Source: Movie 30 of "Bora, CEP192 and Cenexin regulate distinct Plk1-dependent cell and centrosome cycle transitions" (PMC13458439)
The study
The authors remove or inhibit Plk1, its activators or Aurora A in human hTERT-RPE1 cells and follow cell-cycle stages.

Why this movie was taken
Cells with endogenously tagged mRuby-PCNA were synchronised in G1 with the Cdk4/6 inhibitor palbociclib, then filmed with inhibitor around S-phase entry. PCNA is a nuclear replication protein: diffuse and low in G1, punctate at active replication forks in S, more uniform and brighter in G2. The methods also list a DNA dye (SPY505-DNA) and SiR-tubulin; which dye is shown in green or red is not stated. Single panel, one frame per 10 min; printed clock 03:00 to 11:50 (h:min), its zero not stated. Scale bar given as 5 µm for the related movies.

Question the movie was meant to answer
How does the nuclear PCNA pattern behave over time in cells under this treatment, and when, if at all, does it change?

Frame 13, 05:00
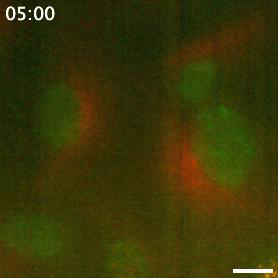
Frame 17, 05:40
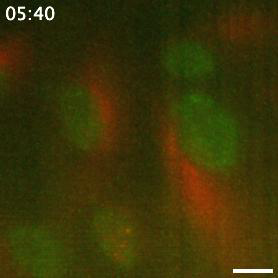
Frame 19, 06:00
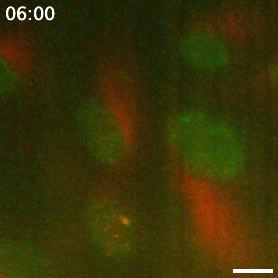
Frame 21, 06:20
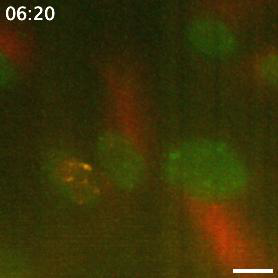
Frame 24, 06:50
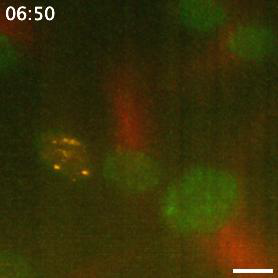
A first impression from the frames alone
Smooth to focal to smooth PCNA in under three hours: too short for a normal whole S phase. Seen: the nucleus has faint, nearly smooth PCNA at 04:30 to 05:10, small foci from about 05:20, a few very bright clusters by 06:50, and none at 07:10. Known: S phase in such cells usually lasts many hours. Inference: most likely the earlier phase was missed through defocus or partial view. The alternatives are a brief late-replication or repair episode in an already G2-like cell, or an abnormally compressed S phase. Without resolving this, the movie does not prove that the nucleus was pre-S at 04:30.

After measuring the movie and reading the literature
Brief replication-spot phase in a half-seen nucleus
One nucleus shows clear replication spots for only about two hours before turning smooth, but it was partly outside the picture at the start and early replication is hard to see in these movies, so an abnormally short DNA-copying phase is not shown.

This is one nucleus, and the key test, an uncropped z-stack or a DNA-synthesis label, is not available. The movie follows RPE1 cells released from a Cdk4/6 block into Aurora A inhibitor. A nucleus enters over the lower edge, gains bright PCNA clusters and turns uniform. The first reader thought this too fast for a whole S phase and suspected a missed earlier period.

The sequence is real. Focal texture is near background at 04:30, firm in all 11 frames from 05:20 to 07:00, peaks at 9.0 noise units at 06:50 and is 1.15 at 07:10. Pattern correlation shows a single cell across the large jump at 06:00-06:10. Values at 04:40-05:10 are ambiguous: they overlap both smooth frames and the granular early stage of a DMSO nucleus. The measurement therefore cannot tell early S from no S in this nucleus.

The start is also incompletely seen. About 29 of 52 pixels of nuclear length are in frame at 04:30, 38 at 05:00 and 45 at 05:10. At 05:20-05:30 foci lie in the deeper parts while the first-seen upper part is nearly smooth. Cropping is not the whole answer: a middle zone in view from 04:30 gained foci in place, the deep zone brightened between 05:10 and 05:20, and total PCNA kept rising after full entry. Bright foci thus really appeared around 05:20. Defocus has little support: erasing the 05:20 foci takes a blur of about 4 pixels, and the nuclear edge was no wider before than shortly after.

The ending is ordinary. Clusters vanish within about 20-30 minutes in siControl and in one DMSO nucleus (2 of 4 nuclei tracked in other movies). No other tracked nucleus shows the full sequence (0 of 4), and the siControl and DMSO central nuclei stay focal or granular for over four hours, which counts against calling two hours typical. One fully visible Plk1i nucleus goes from smooth to clusters in about 100 minutes.

The paper gives control S phase as 3.88 ± 1.21 h, with the shortest points near 2 h; this cell is at or just below that edge. A HeLa study with better optics gives 7.2 h, and an RPE-1 mRuby-PCNA study says first small foci are hard to identify at lower resolution. Real acceleration would oppose the delays after Aurora A depletion; no precedent was found.

Verdict: probably the late, visible part of an ordinary S phase, perhaps in a cell that escaped synchrony (inference). Limited detection plus partial view is favoured, defocus is not, and compression is unlikely but not excluded. This nucleus should not be scored as pre-S at 04:30.

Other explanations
Defocus as main cause: about 0.1. Against: software blur leaves one peak at sigma 3 px and removes all 05:20 peaks only at 4 px; green edge width is 7.0-9.1 px before 05:20 and 7.8-10.9 px at 05:30-06:00. Limits: edge cropped, other channel, no z-stack; width falls to 4.9-5.6 px at 06:10-06:20, so focus may have improved somewhat later.
Genuinely compressed S phase under Aurora A inhibition: about 0.1. For: low PCNA, foci, then uniform bright PCNA in under 3 h, with a real rise in a zone already in view. Against: one cell, cropped start; opposite to siAurora-A (11.24 ± 3.54 h, shortest points about 4 h), though that is depletion, not acute inhibition.
Repair or late-replication episode in an already G2-like cell: about 0.05. Against: nuclear PCNA begins low and ends high, whereas G2 should already be high (Fig. 3A). No damage marker.
Identity swap or splice: below 0.03.
Remaining probability: unclassified.

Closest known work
Nearest opened: PMC5464964 (passages), endogenous mRuby-PCNA in RPE-1; says identifying the first small foci is challenging at lower resolution and uses PCNA rise to mark S entry. Same limitation and marker; no Aurora inhibition in the passages read. PMC3447815 (opened, passages): HeLa PCNA chromobody, early/mid/late S 86, 102 and 244 min, total 7.2 h; a two-hour focal episode is only part of S there; other cell line and better optics. PMC13458439 (source, opened): same focal-to-uniform ending and short control S phases; this nucleus not discussed. PMC8922273 (title and abstract only): replication stress after CDK4/6-inhibitor release. Six searches returned no paper on faster S phase under Aurora A inhibition. Left as new: nothing beyond one cropped single-cell example.

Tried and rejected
My first draft claimed weak foci from 04:40. Withdrawn: the same values occur in smooth frames of this and other nuclei, and peak counts reach 5-9 in later smooth frames. Cropping as full explanation: weakened by the rise in a zone already in view. Identity swap: rejected by correlation. Defocus: not supported, not excluded. Edge sharpness failed in a check (nan), recomputed in a check. Clean DNA/PCNA unmixing impossible. Failed segmentations (DMSO 04:30, Plk1i 10:00) not used; some frames in a check clipped the nucleus (areas 1067-1350 px). Movie 32 too dim by eye, not measured. A fifth movie (such as 27, siAurora-A) was not opened.

